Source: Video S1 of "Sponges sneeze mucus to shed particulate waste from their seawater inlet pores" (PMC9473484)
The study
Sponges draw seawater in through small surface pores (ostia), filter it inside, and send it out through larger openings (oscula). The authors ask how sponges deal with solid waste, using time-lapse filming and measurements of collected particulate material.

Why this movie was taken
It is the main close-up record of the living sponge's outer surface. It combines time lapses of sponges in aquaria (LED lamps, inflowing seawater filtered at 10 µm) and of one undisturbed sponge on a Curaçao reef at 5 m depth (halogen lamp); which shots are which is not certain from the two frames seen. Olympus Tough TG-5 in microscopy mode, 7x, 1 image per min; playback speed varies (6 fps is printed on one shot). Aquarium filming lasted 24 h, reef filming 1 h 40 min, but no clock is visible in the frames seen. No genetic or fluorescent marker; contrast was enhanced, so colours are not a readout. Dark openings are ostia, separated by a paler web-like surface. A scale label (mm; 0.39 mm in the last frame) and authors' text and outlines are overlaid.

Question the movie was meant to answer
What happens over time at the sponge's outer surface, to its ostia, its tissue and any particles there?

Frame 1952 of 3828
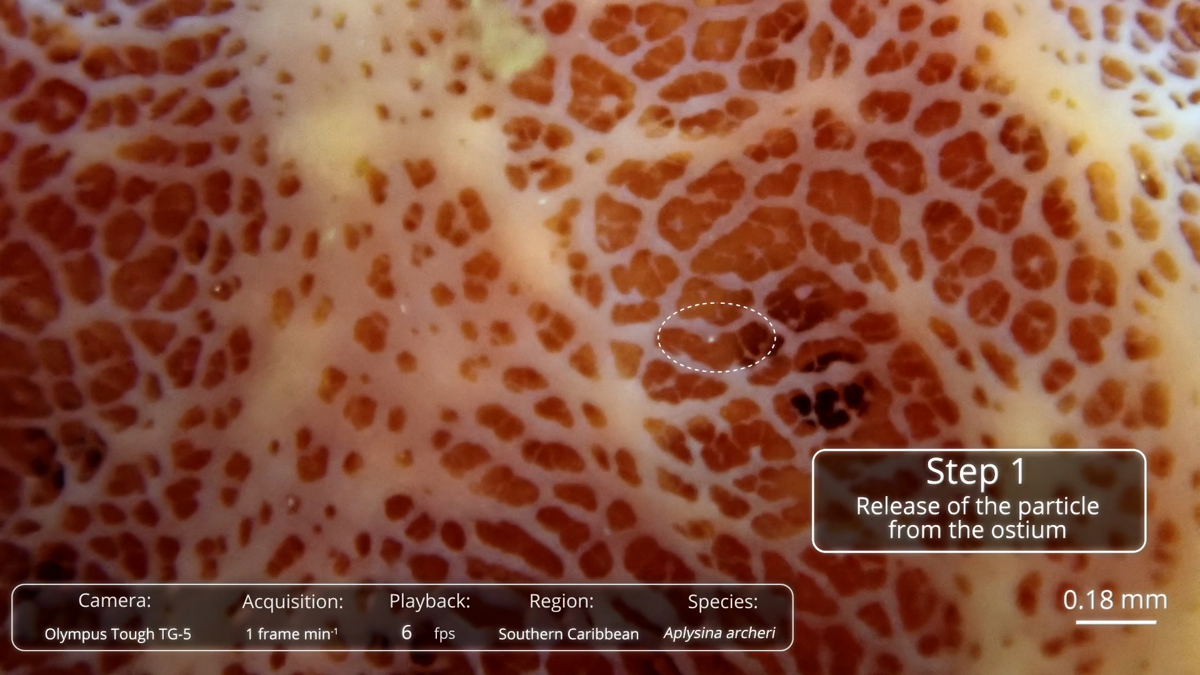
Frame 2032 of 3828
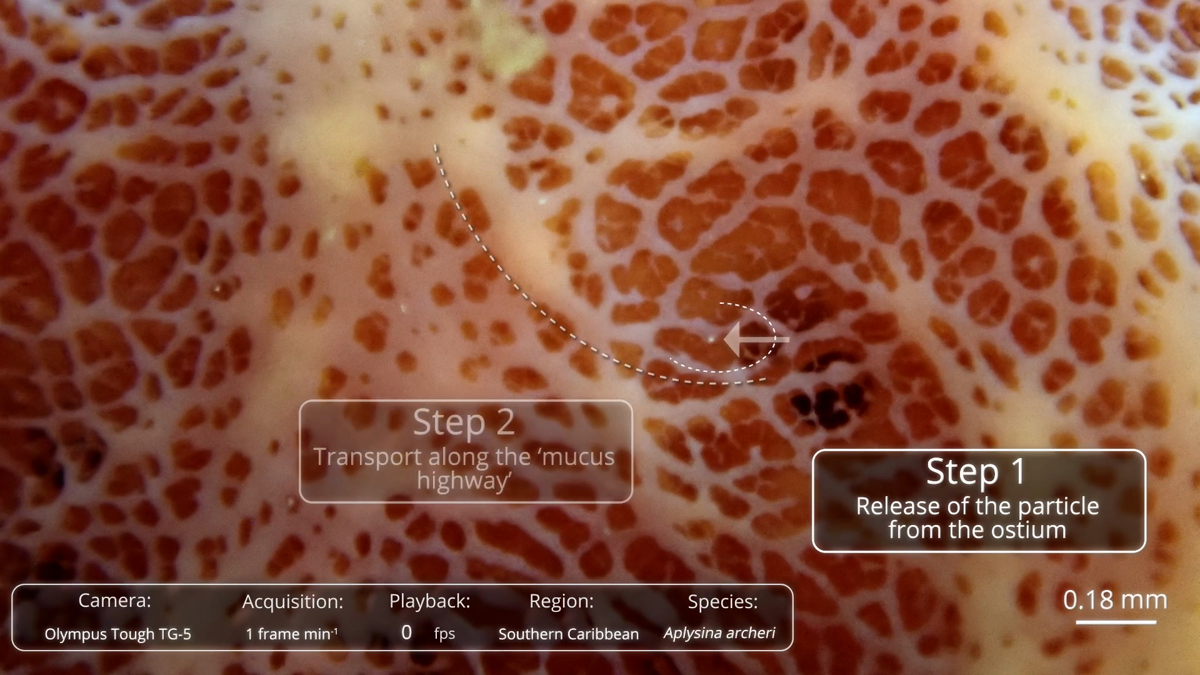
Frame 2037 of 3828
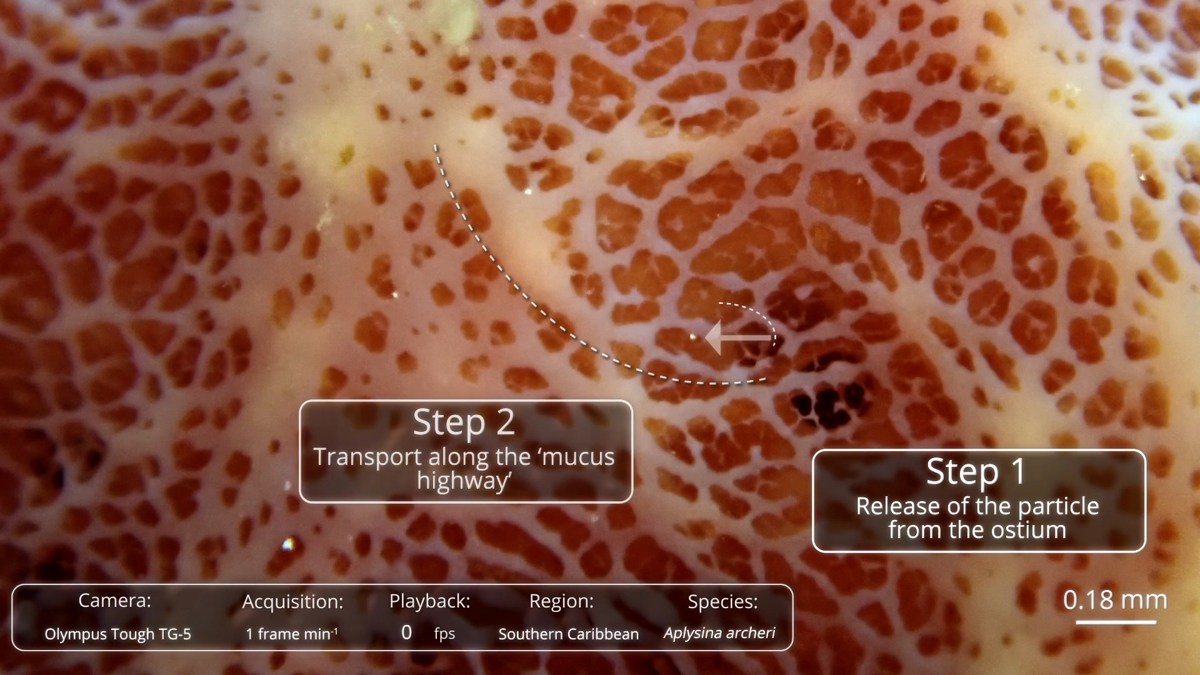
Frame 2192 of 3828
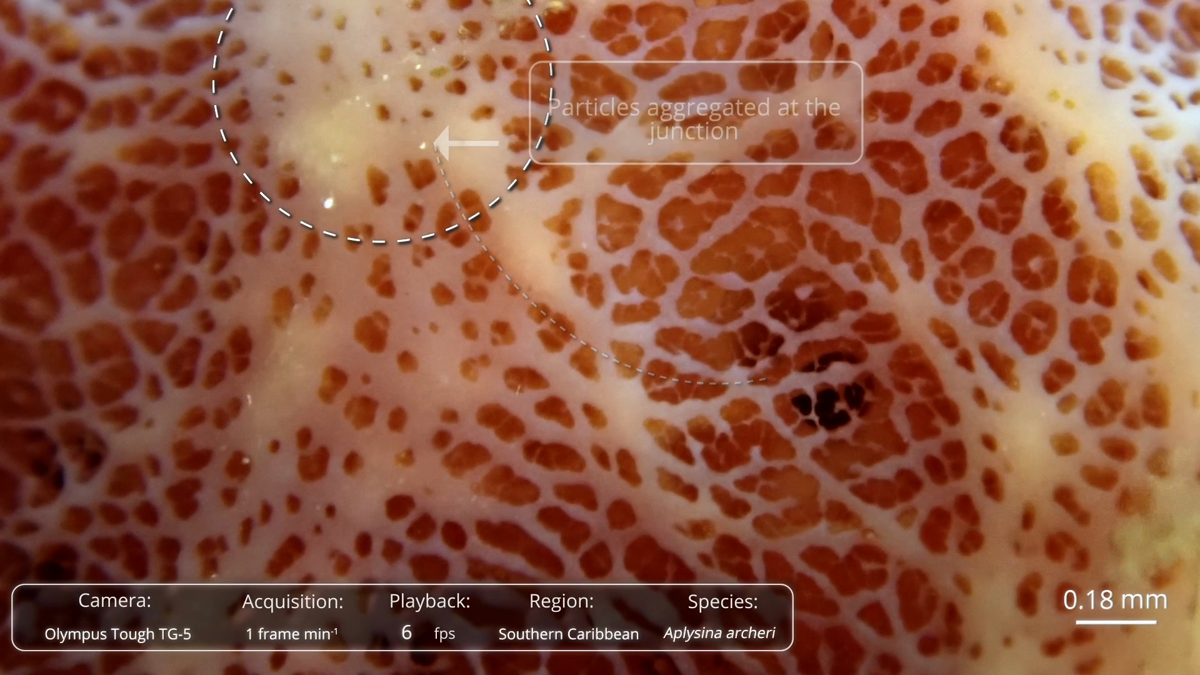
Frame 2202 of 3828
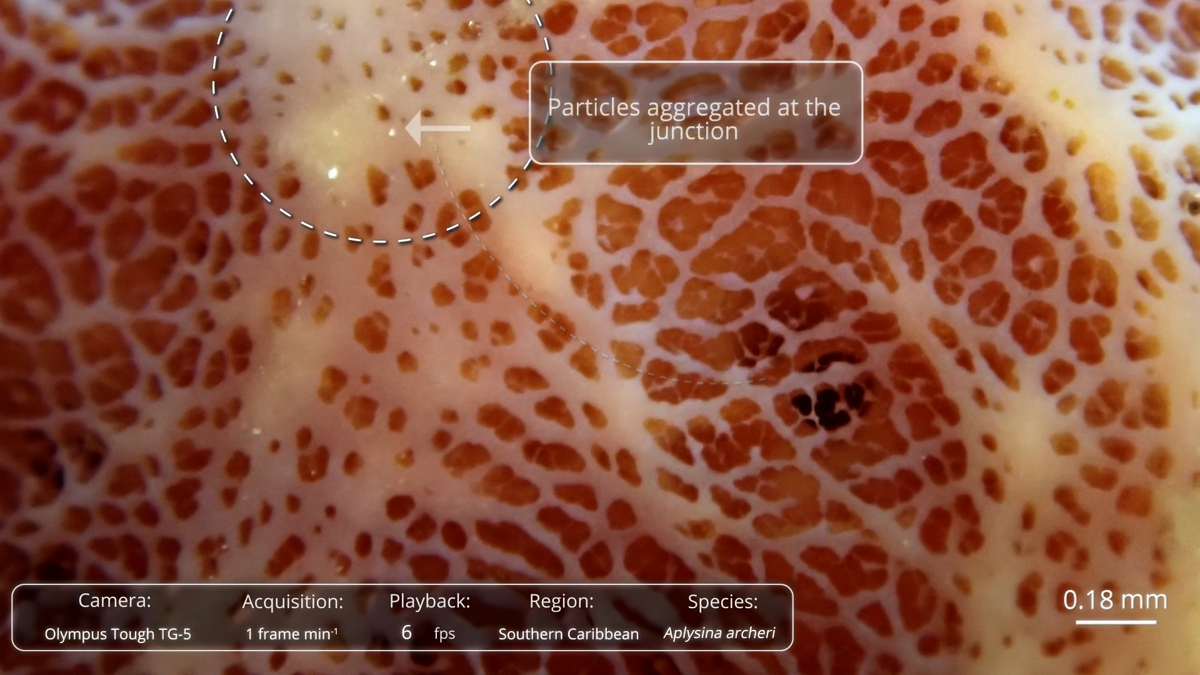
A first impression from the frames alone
Waste follows several lanes that converge on pore-poor tissue and can run in opposite directions. Seen: specks from different parts of the mesh meet at the junction and merge (2187-2292), later grains reuse the ridge (2292-2302), and a small cluster appears on the pore field away from the junction (2403). My notes record it moving to the far ridge while a clump moved the opposite way. Inference: a single uniform current cannot do this, so the surface has several drainage basins with divides between them. The motor is unexplained: known outer-surface cilia are restricted among sponges, and no mesh deformation is visible. Candidates are secretion gradients, crawling surface cells, mucus tension, or suction differences between crowded and sparse pores.

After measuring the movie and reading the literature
One sponge pore field drains waste both ways
On a reef sponge, grains of waste starting in one field of pores creep at the same time to two opposite ridges, with a divide between them, which a single water current could not do; the source paper shows the lanes and junctions but, as far as I read, not the divide.

The cause of the movement, and whether the pattern is permanent, could not be tested from this movie. What can be tested is direction, and the first reader was right about it.

On the reef sponge, 22 grains could be tracked automatically through eight frames, where shuffled frames gave 0-3. In the central pore field, 17 grains were moving at once: all 9 starting at or left of x = 710 went to the left ridge, and all 8 starting at or right of x = 742 went right. The skin moved at most half a pixel in any block, so neither zoom nor drift explains it. The line was chosen after seeing the tracks, and about 15 of the 17 are independent.

The aquarium close-up gives one independent event of the same kind: a bright cluster travels to the far ridge while another grain in the same field travels to the left junction. The 12 fps shot shows this event again but is the same footage. Four grains use the lane to the junction, and two cross from the opposite field.

Several measurements speak against parts of the claim. The swaying yellow clump is not evidence of opposite transport. Arrival on pore-poor skin is only a tendency: pore fraction falls along 15 of 22 reef tracks, and clumps in the wide shot are not significantly biased to pale skin. One aquarium grain keeps a nearly constant speed, but two other long tracks do not, so I withdraw the idea of a general conveyor speed. Playback speed seems to change without the banner saying so, and I rely on no absolute speed.

A single uniform current is excluded for these frames. Surface-bound transport to local sinks fits best. Eddies over the relief, and suction differences between crowded and sparse pores, are less likely but need an inert replica or blocked pumping to exclude. Crawling cells and mucus tension cannot be separated here.

The source paper already describes mucus highways, junctions and an unknown motor. Its Figure 1C plots paths meeting one junction from all sides; its Figure 1H plots reef paths to the left ridge only. I found no description of one field draining to two ridges in the figure, mmc1 or the passages of mmc5 returned. A later paper suggests pseudopodial walking.

Verdict: the lanes are known; the divide inside a pore field, in two of two fields, is a modest addition. Beads placed across one field before and after a contraction would show whether it is fixed.

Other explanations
1. One uniform current: rejected for the frames tested, 17 of 17 reef tracks and 1 aquarium event. 0.02.
2. Local flow over relief, such as paired eddies: would also split at a crest or hollow; not excluded without an inert replica. Against it, slow orderly travel on a wave-washed reef. 0.1.
3. Pore suction differences: not excluded. Grains tend to leave pore-rich areas, but the fall in pore fraction is not significant (15 of 22), and the single constant-speed grain is not matched by two other long tracks. 0.1.
4. Mucus-strand tension toward anchored strings: strings are seen in the aquarium; not separable from cell-driven carrying.
5. Camera zoom, drift or false linking: blocks moved at most 0.5 px; shuffled runs gave 0-3 tracks against 22. Rejected for the reef shot. Aquarium result rests on guided tracks checked by eye.
6. Swaying clump mistaken for transport: correct for the clump; that evidence is dropped.

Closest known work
Nearest, PMC9473484 (opened): same footage, lanes, convergence and open motor. Left as new: counts showing one pore field shedding to two opposite ridges at once.
PMC12626907 (opened, passages): Oscarella moves beads one way by cilia; says most sponges lack outer cilia and suggests pseudopodial "walking" in Aplysina. No divide in the passages read.
PMC5694653 (found, not opened): Ianthella sediment tolerance.

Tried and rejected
Aquarium automated linking: four-frame links contaminated by overlay graphics; stricter chains barely above shuffled. Combined script returned nothing. Clump bias to pale skin not significant. Time-coded reef picture was too cluttered alone, then resolved by tracking in overlay-free areas. Constant conveyor speed, which I stressed in my first version, is withdrawn as general: 1 of 3 long tracks. A late speed-up before the contraction is probably a playback change. Searches found no other sponge surface-lane map.

